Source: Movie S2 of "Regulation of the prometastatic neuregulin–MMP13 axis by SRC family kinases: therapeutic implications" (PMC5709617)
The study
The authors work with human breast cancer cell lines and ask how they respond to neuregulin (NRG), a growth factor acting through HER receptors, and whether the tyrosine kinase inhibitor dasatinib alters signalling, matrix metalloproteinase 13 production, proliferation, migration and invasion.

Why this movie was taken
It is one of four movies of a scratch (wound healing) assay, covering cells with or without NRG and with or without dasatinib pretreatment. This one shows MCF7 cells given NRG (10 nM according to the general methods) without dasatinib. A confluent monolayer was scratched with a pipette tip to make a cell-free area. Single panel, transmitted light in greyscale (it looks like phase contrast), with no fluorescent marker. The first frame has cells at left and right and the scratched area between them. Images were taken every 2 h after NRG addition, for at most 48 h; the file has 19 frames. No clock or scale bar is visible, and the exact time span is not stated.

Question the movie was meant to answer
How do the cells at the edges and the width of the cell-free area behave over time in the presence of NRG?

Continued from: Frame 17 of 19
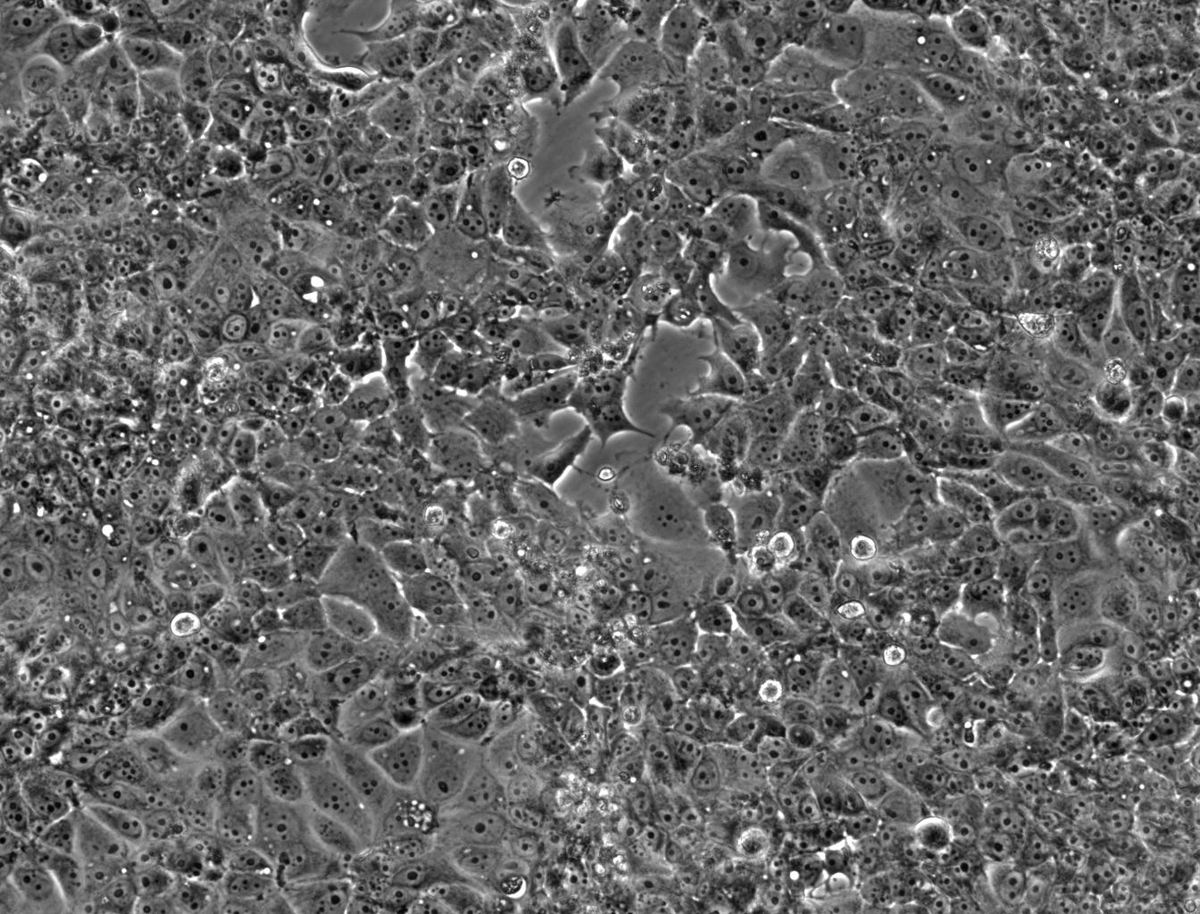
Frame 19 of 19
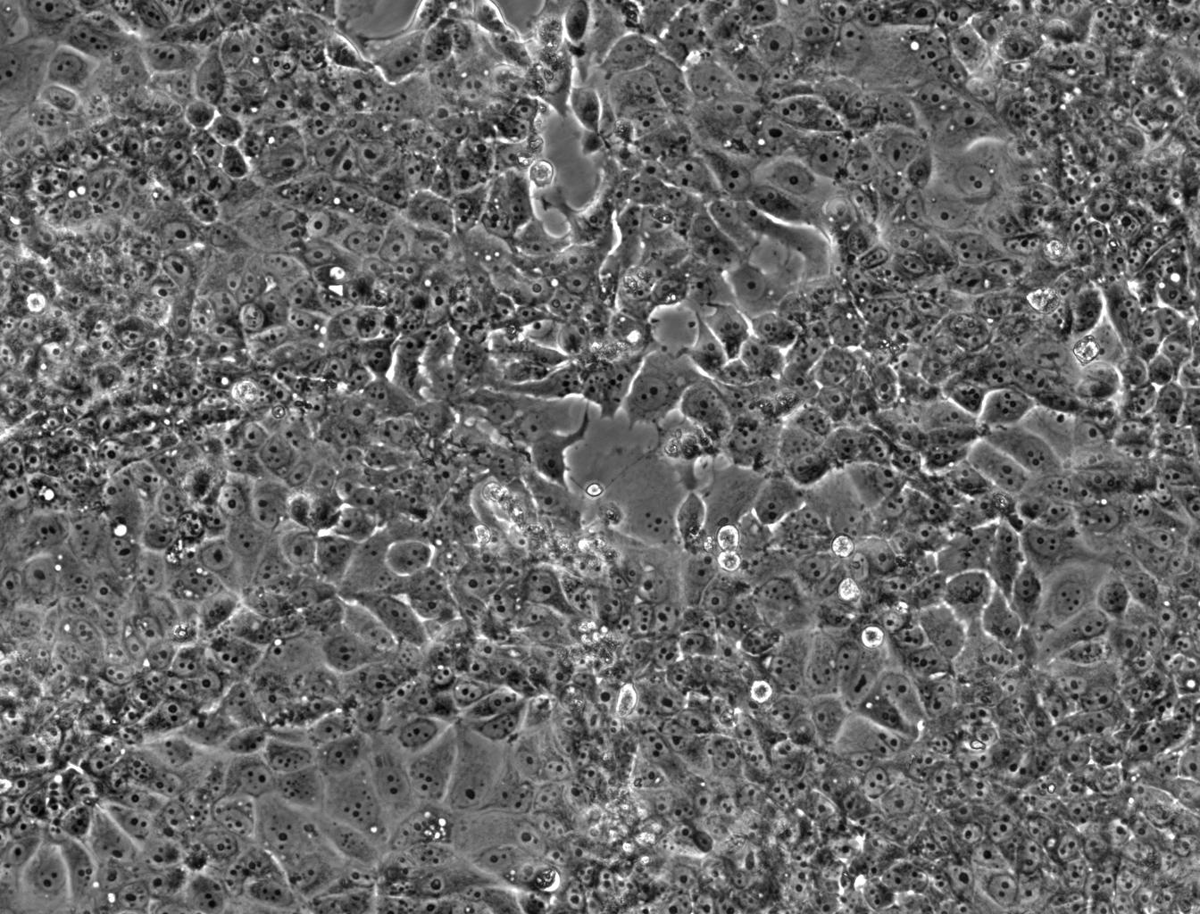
The MCF7 sheets have nearly restored a continuous layer, with bare area reduced to about 1% of the field. Bright bodies on both sheets still converge on the seam, so inward movement persists. At the middle pocket, a nucleated cell body now occupies the space the thin process had divided. It leaves a small rounded hole on one side and, around the attached refractile body on the other, a patch that is bare or covered only by a very thin lamella. The very flat cell beyond keeps its ground, suggesting that thin lamellae can be followed by more stable occupation.

The neighbouring pocket fills under a flat cell. The pocket farther along the seam splits, then becomes a smaller, smooth-rimmed hole with a tiny satellite, consistent with lamellar spreading plus rim contraction.

Several small rounded cells, including a touching pair, stay round, while larger refractile ones vanish by frame 18 through respreading, division or detachment. Over nominally 36 h, NRG-treated cells closed nearly all of the scratch collectively. In the companion movies, unstimulated cells still leave about 48% of the field bare, starting from 70%, and dasatinib-pretreated cells given NRG hardly close at all. One field per condition supports NRG-driven, dasatinib-sensitive closure without identifying the kinase.

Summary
MCF7 cells closed nearly all of the scratch as two cohesive epithelial sheets. Times are nominal, at 2 h per frame. Free edge lets border cells extend lamellae and pull on followers. NRG (heregulin) is known to stimulate motility through HER3/HER4–HER2 signalling, in luminal breast cancer cells partly through P-Rex1 and Rac1 (PMC5239479), although no signalling is visible here.

Bare area fell from about 60% of the field at 0 h to 37% at 6 h and 19% at 12 h, fastest in the first interval. Cells behind the borders flattened, and rows behind one bulging front elongated toward the gap while openings appeared between them. The sheets first touched between 14 and 16 h, with about 11% bare. By 20 h several bridges had divided the gap into pockets totalling about 4%.

After contact, the seam beside the leader cell became less distinct by 24 h, with about 2% bare, and stretched cells shortened, probably as outward pull eased. From 24 to 36 h, individual lamellae advanced and retreated in the last pockets, leaving about 1% bare, while both sheets kept drifting slowly toward the seam. Spreading and traction probably drove early closure; division may have contributed later.

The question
The movie answers the descriptive question clearly: with NRG, both edges advance unevenly but together, without wholesale scattering, and the cell-free area nearly disappears. Frames 1, 4 and 7 show rapid narrowing, frames 9 and 11 show contact and bridging, and frames 13 to 19 show slow, fluctuating filling. The late slowdown partly reflects loss of free edge, so it need not mean weaker motility.

NRG's role comes from comparison. Over the first 6 h the gap loses about 23% of the field here and about 6% in the companion movie of unstimulated cells, which still have 48% of the field bare at the end (from 70%). With dasatinib pretreatment the gap stays near 60% both with NRG (61 to 59%) and without it. This supports NRG-accelerated, dasatinib-sensitive closure, but each condition is one field, and dasatinib inhibits several kinases. Many cells also round up in the later dasatinib movies, so toxicity or lost adhesion could add to the late failure; in the NRG-plus-dasatinib movie, closure is already poor before much rounding. Migration cannot be fully separated from spreading and proliferation, and absolute speeds are unavailable without a scale bar.

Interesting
First, openings form behind the advancing fronts, and many later fill (frames 4 to 13). Traction may temporarily exceed junction strength. I am confident of the openings, moderately so of the cause. Traction microscopy with labelled E-cadherin, with and without NRG, would test it.

Second, the last pockets open and close repeatedly, sometimes with smooth rims, instead of shrinking steadily (frames 13 to 19). Lamellar spreading may compete with retraction, with contractile rims contributing; the two are known to cooperate in other epithelial gaps (PMC4510701). The fluctuation is clear, the mechanism uncertain. Faster imaging of labelled actin and myosin, plus Rac/Arp2/3 or myosin inhibition, could separate them.

Third, several round cells, some blebbed, fail to respread for longer than mitosis normally lasts (mainly frames 11 to 19). They may be dying, extruded or poorly attached; mitotic arrest is possible. Similar round cells also appear in the unstimulated movie and far more in the dasatinib movies, so NRG is not needed for them. Persistence is fairly certain for some, but tracking across 2 h gaps is imperfect and fate is unknown. Caspase, membrane-integrity and histone reporters would resolve fate.

